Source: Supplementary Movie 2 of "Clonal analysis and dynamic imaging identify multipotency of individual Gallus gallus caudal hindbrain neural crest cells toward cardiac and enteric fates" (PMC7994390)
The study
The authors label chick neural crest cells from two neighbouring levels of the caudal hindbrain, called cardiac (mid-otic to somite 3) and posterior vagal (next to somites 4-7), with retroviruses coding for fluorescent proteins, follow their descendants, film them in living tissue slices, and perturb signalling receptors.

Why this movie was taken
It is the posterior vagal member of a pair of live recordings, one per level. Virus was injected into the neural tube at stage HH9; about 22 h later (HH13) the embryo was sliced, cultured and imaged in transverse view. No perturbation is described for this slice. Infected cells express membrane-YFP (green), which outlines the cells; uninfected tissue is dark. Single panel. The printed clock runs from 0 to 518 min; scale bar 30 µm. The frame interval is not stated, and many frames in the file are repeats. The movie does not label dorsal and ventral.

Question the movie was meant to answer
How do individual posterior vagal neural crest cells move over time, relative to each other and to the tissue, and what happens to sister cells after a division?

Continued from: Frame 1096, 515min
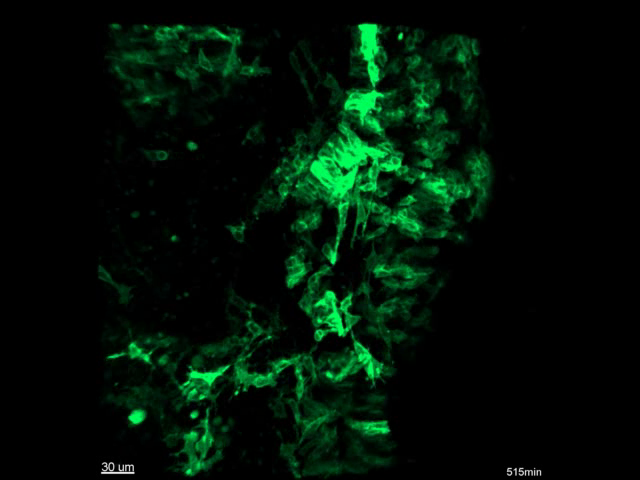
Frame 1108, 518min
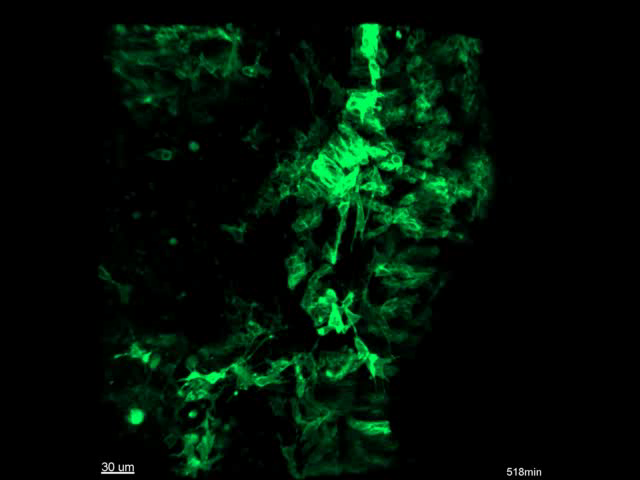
The labelled cells keep reshaping in this last 3 min step without any clear travel. In the lower border mass, a bright bar-shaped cell becomes a triangle with a broad base, and the small ring beside it turns into a filled, compact body. Rapid spreading of cortex and membrane would explain this, but overlapping cells or a focal shift could too, and no sister pair appears. The outermost cell near the star shortens its outward arm by roughly 10 µm, while an isolated cell higher up extends a thin one. The star stays put, still close to the chain behind it.

Over the whole recording, these cells advance individually with frequent reversals, and their chains and bridges last only tens of minutes. More than ten cells divide after rounding, each cleaving within a few minutes, and those in open tissue usually respread within about ten. Sisters follow no single rule: one pair stays joined for at least half an hour, one becomes an outward cell with a trailing partner, and two pairs part into different surroundings, one of them ending roughly 75 µm apart.

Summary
Posterior vagal neural crest cells move through the slice as mesenchyme. They extend processes, adhere, pull the body forward and release the rear late, so fronts and contacts are constantly remade. At 0min most bright crest cells lie in a strand and cluster beside packed, probably neural tube, cells. Cells then leave the cluster singly, but haltingly: one apparent departure is reversed between 161 and 189min, while another cell travels outward from 161 to 238min and then divides. One bright star-shaped cell reshapes for hours and moves outward mainly at 434-476min. A chain along the border breaks up by 133min, and a bridge between groups lasts only from about 469 to 501min. More than ten cells divide between 39 and 452min, in the tube, along the border and among migrating cells; each rounds, then splits within a few minutes. Compact bodies, many probably dying cells, are common at 116 and 238min and fewer later. By 420-518min, labelled cells form a loose network in territory outside the original cluster that was nearly unlabelled at the start.

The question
Largely answered for movement, partly for sisters. The cells move mostly as individuals, with frequent reversals, changing neighbours and brief contacts or chains; the population still spreads outward (0, 116, 238 and 420min). Sisters respread and then behave variably. The pair born at 238min stays joined through 273min. The migrating cell that divides at 291min leaves one sister that extends outward and one that stays linked beside it until lost after 322min. A border pair born at 354min parts, one sister along the border and one in the row of upright cells. An isolated outer pair born at 427min separates to about 40 µm by 476min and roughly 75 µm by 508min. A pair born at 452min becomes an outward cell with a trailing partner. So sisters may stay together or diverge; too few are traced to say which is usual. Tissue drift of about 30 µm, mostly in the first 150min, changing focus and unlabelled neighbours limit measurements, and dorsal and ventral are unmarked.

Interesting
First, the migrating cell keeps a fine outward fibre through rounding and cleavage (280-298min), and the sister on that side later extends outward. Retained adhesion could transmit direction through mitosis. In zebrafish trunk crest, a leader's division gives one leading and one following daughter [PMC9214262]. Confidence is low, from one cell; label histone and F-actin, then cut fibres by laser and compare daughter directions.

Second, the border masses come to look epithelial. Upright, parallel cells form a curved row in the lower mass by about 385-420min and are clear in the upper mass by 448min. One border cell divides side by side within such a row (301min), and one sister born at 354min flattens into it. These cells may be becoming, or recovering as, an epithelium, although their identity is unknown. Confidence in the changed pattern is moderate, in the cause low, since drift or focus could expose other cells. Stain for laminin, N-cadherin, apical proteins, SOX10 and SOX2, and image in depth.

Third, compact bodies gather around the cluster, then become scarcer. One stays against a healthy outer cell through its division and resembles a daughter, so touching rounds alone do not prove mitosis. Death may follow slicing or infection, or be normal culling, with debris cleared or drifting away. Confidence in death is moderate. Add a live caspase reporter and compare intact, uninfected embryos.

